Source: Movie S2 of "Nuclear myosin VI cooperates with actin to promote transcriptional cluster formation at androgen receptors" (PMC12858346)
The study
The authors use super-resolution microscopy, protein interaction assays and inhibitors to ask whether myosin VI, a motor protein that moves along actin filaments, takes part in signalling by the androgen receptor (AR), a hormone-activated transcription factor.

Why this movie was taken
To film AR, myosin VI and nuclear actin together in a living cell. An NIH3T3 mouse fibroblast co-expresses AR-GFP (red), Halo-myosin VI (cyan) and a nuclear actin chromobody-mCherry (yellow, reports nuclear actin). Imaging was done 16 h after adding the androgen dihydrotestosterone (DHT, 10 nM; label +DHT), by lattice SIM in burst mode, about 18 frames per second. The movie includes an overview of the nucleus (scale bar 2 µm) and a magnified view (scale bar 0.2 µm). The printed clock is in seconds, from 0.000 in the first frame to 16.936 in the last; it may restart between views. There is no untreated cell in the frames shown.

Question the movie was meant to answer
How are AR, myosin VI and nuclear actin positioned relative to one another after androgen treatment, and how does this change over seconds?

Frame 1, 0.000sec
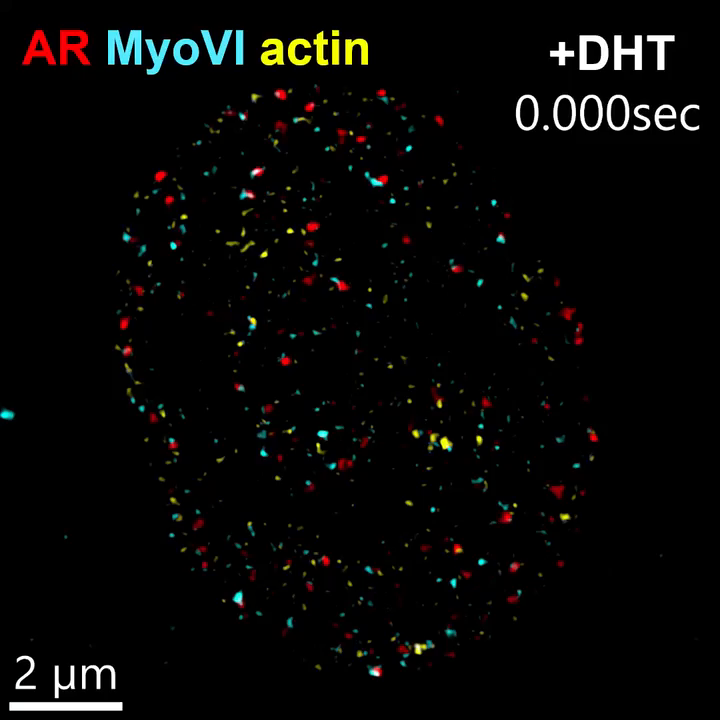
The androgen receptor (AR) is a hormone-activated transcription factor. From other work, unliganded AR sits largely in the cytoplasm with chaperones; DHT binding drives it into the nucleus, where it dimerizes, binds response elements and gathers with coactivators in foci, while individual steroid receptors stay bound for several seconds to a few minutes (PMC11506798). Myosin VI walks toward actin's minus end, and in other nuclear systems it can anchor RNA polymerase II clusters (PMC8924246). Nuclear actin exists as monomers and short, dynamic filaments. The experiment asks whether AR, motor and actin share sites, and for how long.

After 16 h of DHT, AR is nuclear and concentrated in scattered foci roughly 0.2 µm across, with almost none detected outside the nucleus. Myosin VI forms smaller puncta throughout the same nucleus. The actin chromobody marks dots and short rods, locally clustered, but no long filaments cross the nucleus. Signal-poor interior patches are probably nucleoli or dense chromatin.

The three only partly coincide: several AR foci overlap or abut myosin VI, most clearly one at the lower pole of the nucleus, yet many stand alone, and actin touches only a few. Such contacts could reflect tethering or chance proximity in a crowded nucleus; one frame cannot tell, nor, without an untreated cell, show that DHT caused them.

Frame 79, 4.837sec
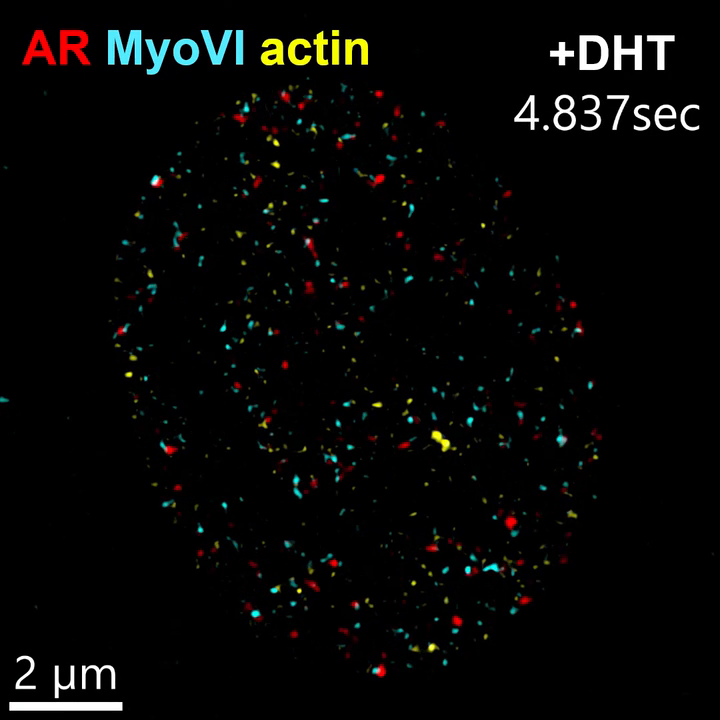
AR foci hold their places for seconds, but myosin VI partners them in different ways. At the lower pole of the nucleus, motor stays against the AR focus throughout: it covers more than half of the focus at first and only about a fifth by 4 s, but never leaves. The AR focus at the upper-left nuclear rim starts without detectable motor, gains it by about 2 s and still overlaps it at 4.8 s. Just inside the lower rim, another AR focus overlaps motor at 2.3 and 3.1 s, then remains after that signal is gone by 4.1 s. AR is therefore probably held by chromatin or coactivators, with myosin VI retained or replenished at some sites and exchanging at others; drift through the thin focal plane could mimic such exchange. No sustained directional transport is evident.

Nuclear actin behaves differently: separate central dots draw together by 1.5 s, form a continuous body about 0.5 µm long by 3.1 s, then shorten. This could be polymerization or clustering of existing short filaments. Myosin VI overlaps its edge for about a second around 2–3 s, but AR does not gather there, so most AR–motor contacts do not require visible assembled actin.

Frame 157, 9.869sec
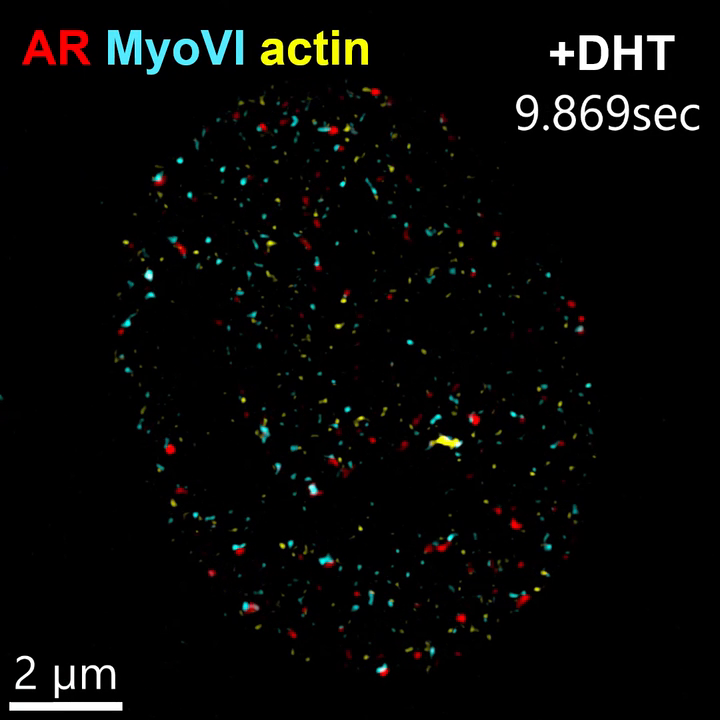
The central nuclear actin assembly is a lasting but continually remodelled structure: instead of dissolving after shortening, it is small at 5.6 s, frayed at 6.6 s and compact at 7.4 s, then a nearly 0.6 µm bar by 9.1 s, lying at a different angle from the one at 4.8 s. Turnover or bundling of short filaments would explain this, although tilting through the focal plane could contribute. Myosin VI now overlaps it repeatedly, at about 7 s, along one edge at 8.1 s and at the bar's end at 9.9 s. The motor is probably binding and releasing actin, as its affinity for filaments predicts, but these contacts show neither stepping nor pulling. Distinct AR foci remain outside the bar.

Myosin VI contact with AR ranges from brief to lasting. At the lower-pole AR focus it is unbroken, with overlap shrinking at about 8 s and covering nearly half of the focus again by 9.3 s. At the upper-left rim the overlap weakens around 6 s and again near 9 s but does not disappear. By contrast, the AR focus just inside the lower rim, without overlapping motor at 4.8 s, gains it by 5.8 s and has little left by 7.5 s. Motor is thus probably retained or constantly replaced at some AR sites and only visits others, mostly without visible actin bridging them.

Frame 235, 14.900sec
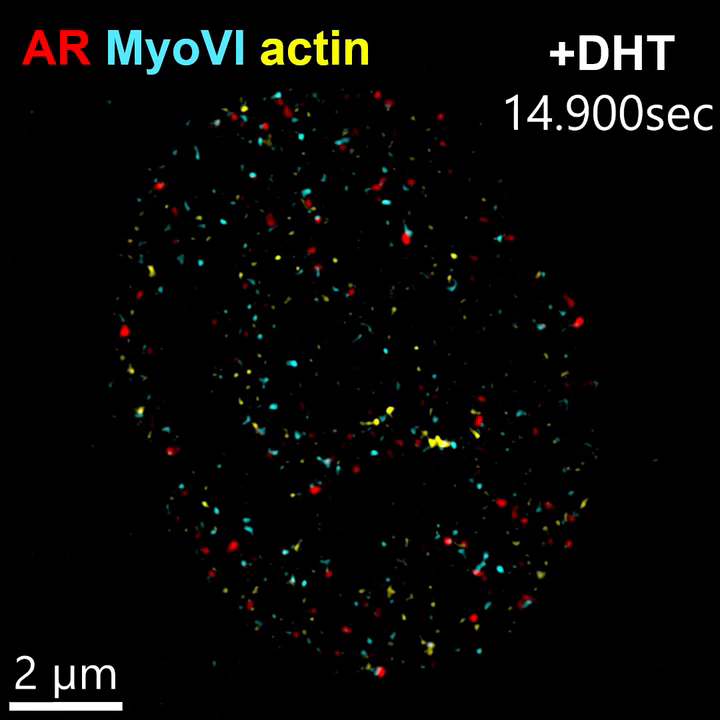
AR foci are not fixed deposits: they build up and fade in place within seconds, and myosin VI contact does not track this in one consistent order. In the upper right interior, a faint AR focus overlaps motor at its lower end from 10.4 to 11.2 s, then brightens with little motor until 14.1 s, after which a motor patch abuts it. At the right rim, motor overlaps AR until about 11.4 s; a brighter AR focus then stands almost alone before motor returns to its edge from about 13 s. Elsewhere in the upper interior, AR fades by about 13.5 s while its motor patch remains, so AR does not always outlast its partner. Recruitment exceeding release could explain the growth, though chromatin moving into focus would look similar. AR at the upper-left rim has lost its motor by 13.9 s. At the lower pole the overlap dwindles to a trace at 13.9 s but has regrown by 14.9 s, so that contact now spans about 15 s.

The actin bar divides into lobes and shrinks, with heavy myosin VI overlap at about 11.6–12.4 s, then re-extends while a rod of motor projects from its end at 13–14 s. A second actin assembly appears about 1 µm away by 14.1 s, suggesting a locally favourable site for assembly or clustering.

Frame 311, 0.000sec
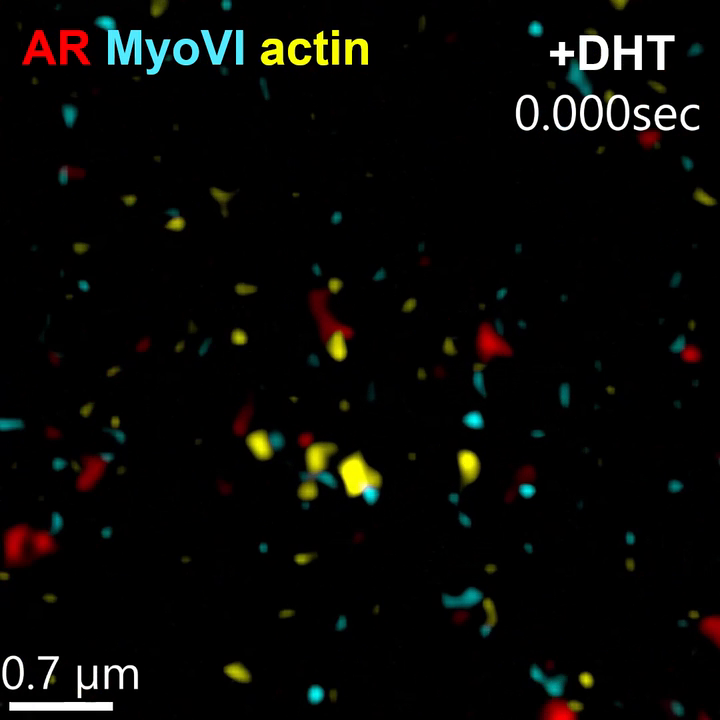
The actin assemblies kept turning over to the end of the overview: the second one had broken down by 15.7 s, leaving an elongated myosin VI patch beside its remnant, and was gone by 16.4 s. The main bar persisted as a lobed body without clear motor at its end. AR at the upper-left rim regained myosin VI, extending the pattern of repeated visits.

The view then returns to time zero and magnifies the central actin site, so differences from 14.9 s are not new events. Here actin consists of three or four separate bodies, the largest about 0.25 µm, in a loose row. Myosin VI lies between or against several, as expected for a filament-binding motor. Small AR foci sit beside two of them, and a longer AR body meets an actin dot without visible motor. This qualifies the earlier notes: AR was sparse here, but not absent. The three mostly adjoin rather than merge, suggesting a shared neighbourhood, perhaps by chance, rather than one mixed complex.

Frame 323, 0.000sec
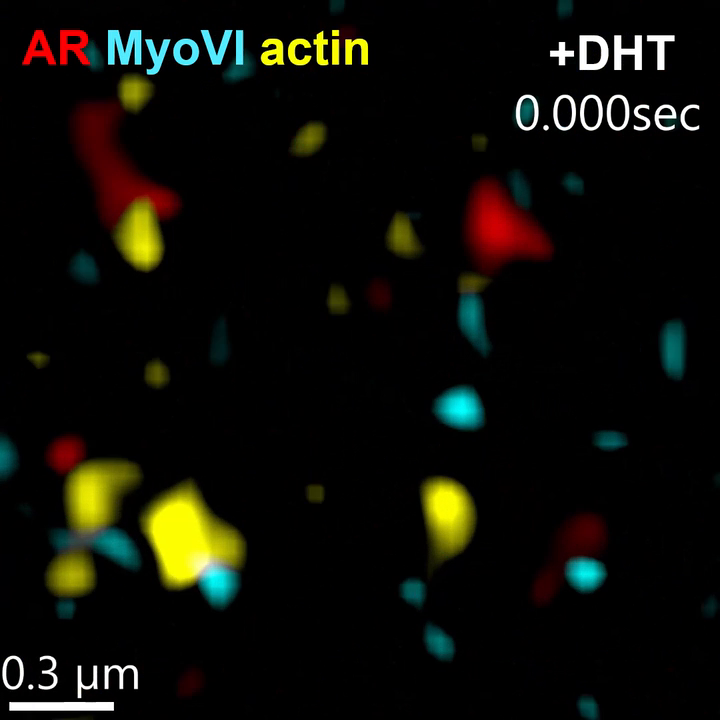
Nothing in the nucleus has advanced: the clock stays at zero while the same instant is enlarged, so no molecule has moved, bound or left.

The closer view shows several different arrangements side by side. Myosin VI meets the largest actin body at one corner, with a small zone of true overlap, and another motor patch spans the gap between two smaller actin bodies. It could be linking short filaments or holding them in place, but a still cannot show whether it is bound or bearing load. A compact AR focus, about 0.25 µm across, lies beside an actin speck that abuts a myosin VI patch, the clearest row of all three so far. Another AR pair adjoins motor without visible actin, and the elongated AR body meets actin without motor. No single fixed AR–motor–actin unit is therefore evident. Neighbours within SIM resolution, roughly 0.1 µm, may still be many molecules apart, so persistence over the coming seconds will be the better test.

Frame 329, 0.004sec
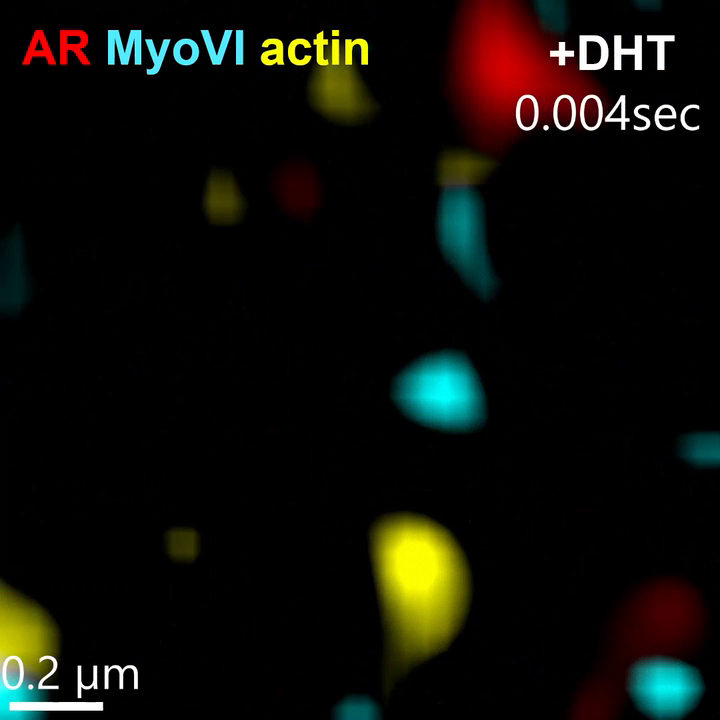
The nucleus has not visibly changed: the magnified sequence is only starting, and successive images in it are 0.19 s apart, so AR, myosin VI and actin are still at the same instant, enlarged further. In living cells a single myosin VI step takes about 1 s on average (PMC13003488), so no motor movement would be expected.

The enlargement now centres on the AR–actin–motor row. The AR focus nearly touches an actin speck under 0.1 µm thick, and the speck meets the end of a myosin VI patch about 0.25 µm long with only a sliver of overlap. The actin could be a short filament between receptor and motor, but at that size it is near the resolution limit, so bridging is a guess. A denser myosin VI cluster lies about 0.1 µm beyond, clear of both the patch and a tapering actin body, so not all motor here is joined to visible actin.

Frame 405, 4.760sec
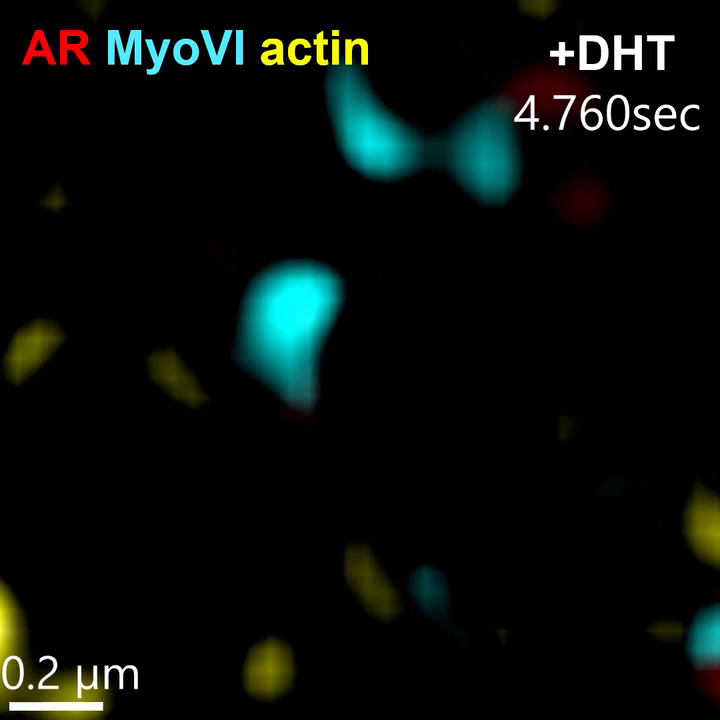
The AR–actin–motor row is transient: its myosin VI patch shrinks to a speck by 0.2 s and the actin speck is gone by 0.4 s, while AR remains. That weakens the idea of a stable actin bridge. From 0.2 s myosin VI instead overlaps the far side of AR directly, for more than 2 s, with actin touching the AR edge at about 1.5–1.9 s. The motor separates by 2.9 s, and AR stands alone at 4.0 s before fading. By 4.8 s two linked myosin VI lobes lie there, one against the residual AR. This fits repeated binding and release, although movement through the focal plane could contribute.

The large actin body shrinks from about 0.4 to 0.2 µm by 1.5 s, has a myosin VI speck on its tip at 2.3 s and is gone by about 2.7 s. Actin meanwhile strengthens at the lower left, so loss is local, probably through filament turnover or dispersal. A second AR focus forms nearby by 1.7 s, with a small actin dot at its end, and becomes a crescent near motor by 2.9 s. It vanishes abruptly by 3.6 s, together with much of the neighbouring actin, which suggests movement out of focus. A myosin VI patch then occupies its place, and is large and bright by 4.8 s.

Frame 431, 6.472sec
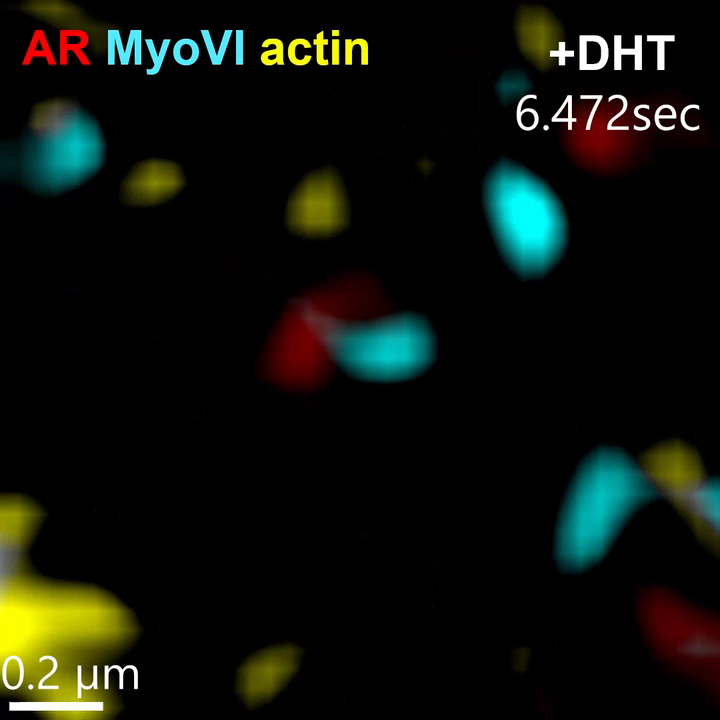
AR now accumulates at a site already marked by myosin VI, the reverse of the order at the first row, although an AR crescent had occupied almost the same place before the motor arrived, so AR may be returning to a preferred site. At the central patch, AR is only a trace at the motor's lower tip at 4.8 s, strengthens beneath it from 5.1 s and overlaps almost the whole, smaller motor patch by 6.1 s. The motor then extends a thin arm sideways, and by 6.5 s most of its signal lies about 0.2 µm away, leaving a broad AR wedge joined to it by a sliver of overlap. Myosin VI might help capture AR there and then release, but chance encounter or tilting through the focal plane would look similar. The sideways shift could be movement or loss beside new binding, not demonstrated stepping.

No actin touches this pair; a dot appears nearby only at the end. Elsewhere, a lengthening motor patch reaches an actin body with motor on its far side, while the lower-left actin assembly enlarges again, consistent with continuing filament turnover.

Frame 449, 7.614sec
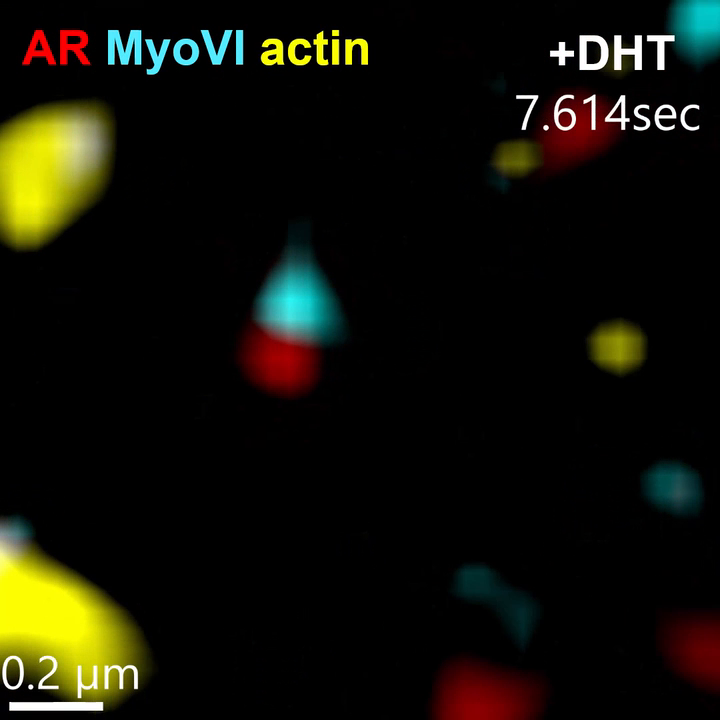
Myosin VI leaves the central AR site and a separate motor patch replaces it while AR stays. The original patch shrinks and detaches by 6.9 s; AR then compacts and brightens, and new motor signal appears within its upper part at 7.0 s, with the old patch still present about 0.2 µm away until at least 7.2 s. That overlap in time favours arrival of other motors over the first patch stepping back. As the new patch grows, AR fades beneath it, leaving them mostly adjoining by 7.6 s. No clear actin bridges them, and the actin dot above is gone by 7.2 s.

Actin accumulates at an upper-left site already holding myosin VI, abruptly expanding around it at 7.0–7.2 s. Clustering of existing filaments, or focal drift, explains that speed better than simple elongation. Near the upper-right AR, another AR–actin–motor row forms by 7.2 s, but the motor has almost vanished by 7.6 s, again a transient arrangement.

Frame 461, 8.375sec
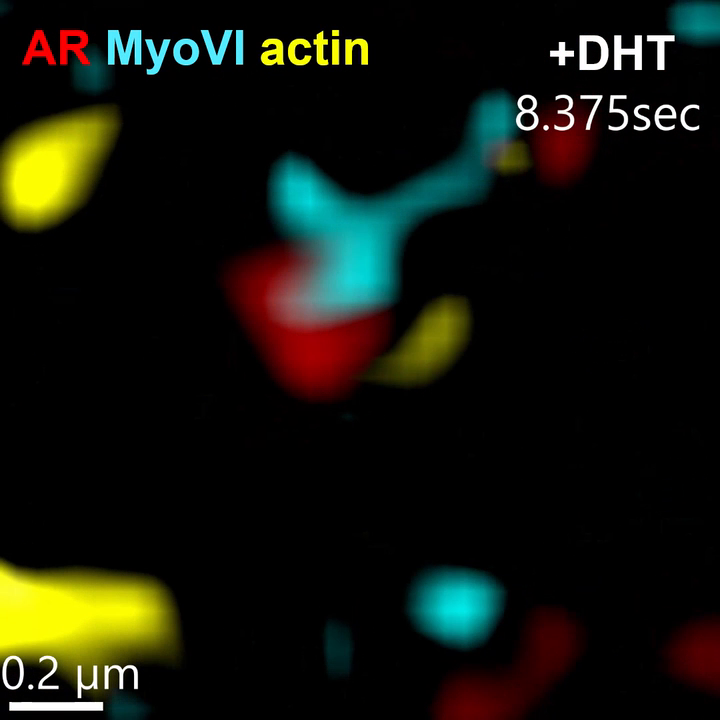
Myosin VI forms a continuous span between two AR sites, the most extensive arrangement so far. At 7.8 s the central motor patch fades and sends out a thin arm, while motor reappears on the actin dot beside the upper-right AR. In the next image, 0.19 s later, a strand about 0.6 µm long already reaches from that dot to beside the central AR, and by 8.2 s it fuses with a separate patch on the AR's upper end. This is too fast for walking, since myosin VI moves at about 0.1 µm/s in living cells (PMC13003488). Many motors may have gathered on chromatin or on filaments too sparse to detect. The strand could also have tilted into focus, and because motor patterns changed unusually strongly across the whole nucleus at that moment, an imaging contribution is likely.

AR elongates before the motor overlaps it again, then broadens to about 0.35 µm, suggesting local accumulation. Actin flickers at its lower edge and strengthens by 8.4 s, away from the motor. The upper-right row, called transient earlier, has re-formed and lasted about 0.6 s. The upper-left actin persists without its motor.

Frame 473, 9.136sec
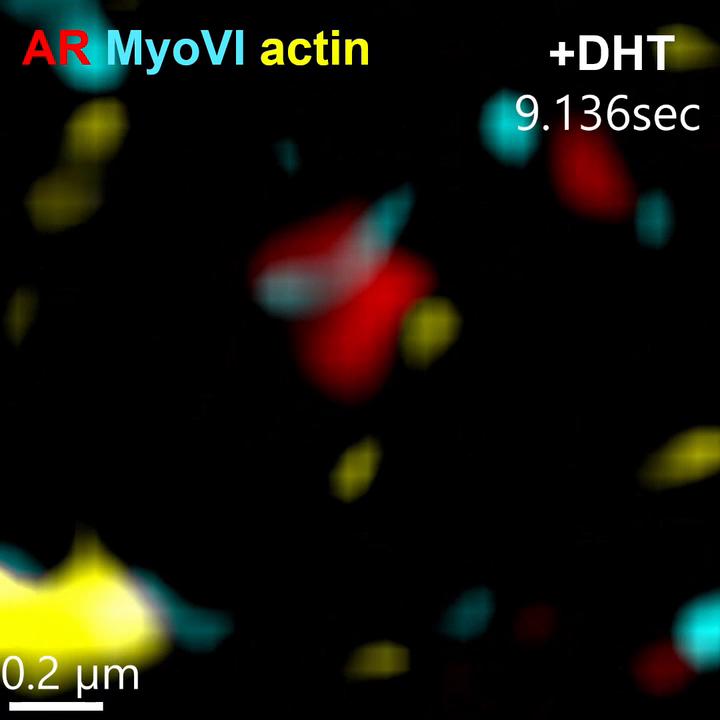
Myosin VI's span between the two AR sites comes apart from its middle, lasting about 0.8 s as a continuous strand. It thins by 8.6 s, is a thread at 8.9 s and is broken by 9.1 s, while motor remains at both ends. This fits motors dissociating from a weakly held middle, though tilt out of focus could do the same. At the central site, the motor's upper lobe vanishes by 8.8 s and the rest becomes a band lying mostly within AR, then fades. AR meanwhile brightens and spreads to about 0.4 µm, so continued accumulation does not require the span.

Actin separates from this AR at 8.8 s, then touches its edge again from 8.9 s, with the motor band lying elsewhere on AR: a three-way neighbourhood without actin bridging. The upper-right row loses its actin by 8.9 s, but AR and motor remain.

The upper-left actin dims and splits into two lobes after only a brief motor contact. The lower-left actin persists, with motor overlapping its end from 8.8 s, again showing locally independent turnover.

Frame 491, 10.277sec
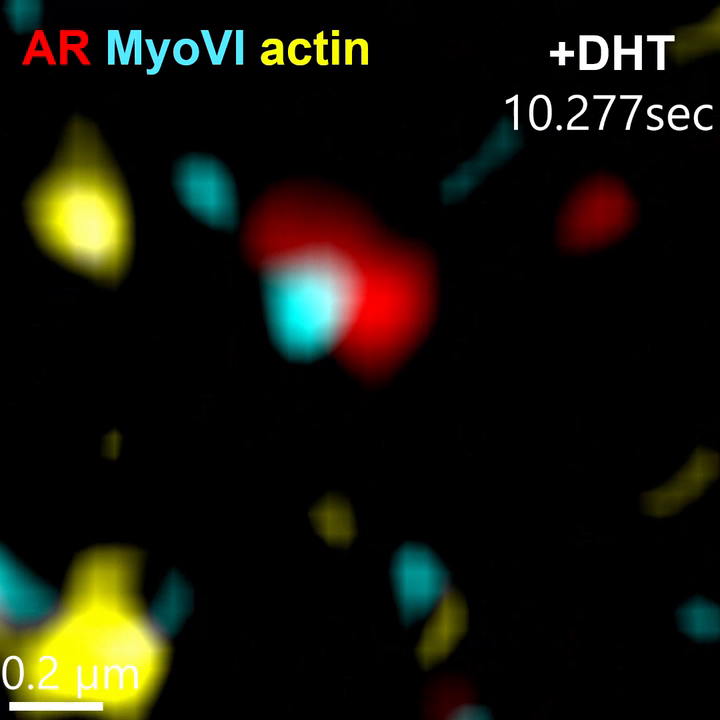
Myosin VI redistributes within the central AR site rather than leaving it. The motor band gathers over the AR interior by 9.5 s, moves to its lower-left edge by 9.7 s, and strengthens there into a patch about 0.2 µm across by 10.3 s, still partly overlapping AR. Its fading at 9.1 s was therefore not the end of the contact. AR brightens until about 9.7 s, then loses roughly a quarter of its signal by 10.3 s as motor builds up. Edge actin flickers and is gone by 9.9 s, so neither AR retention nor motor gain requires visible actin. Exchange of motors at AR-bound chromatin or coactivators is probable, though rotation of the cluster could also shift the overlap.

The upper-right AR and its motor almost vanish together by 9.7 s. AR returns without adjoining motor by 10.1 s, after an actin speck briefly coincides with an AR trace; local movement through focus could explain the joint loss.

Myosin VI overlaps the lower-left actin most strongly at 9.7 s, then largely withdraws while actin persists. The upper-left actin brightens abruptly by 10.1 s without motor, which then overlaps its core by 10.3 s. Filament clustering probably recurs at this site, and here actin precedes the motor.

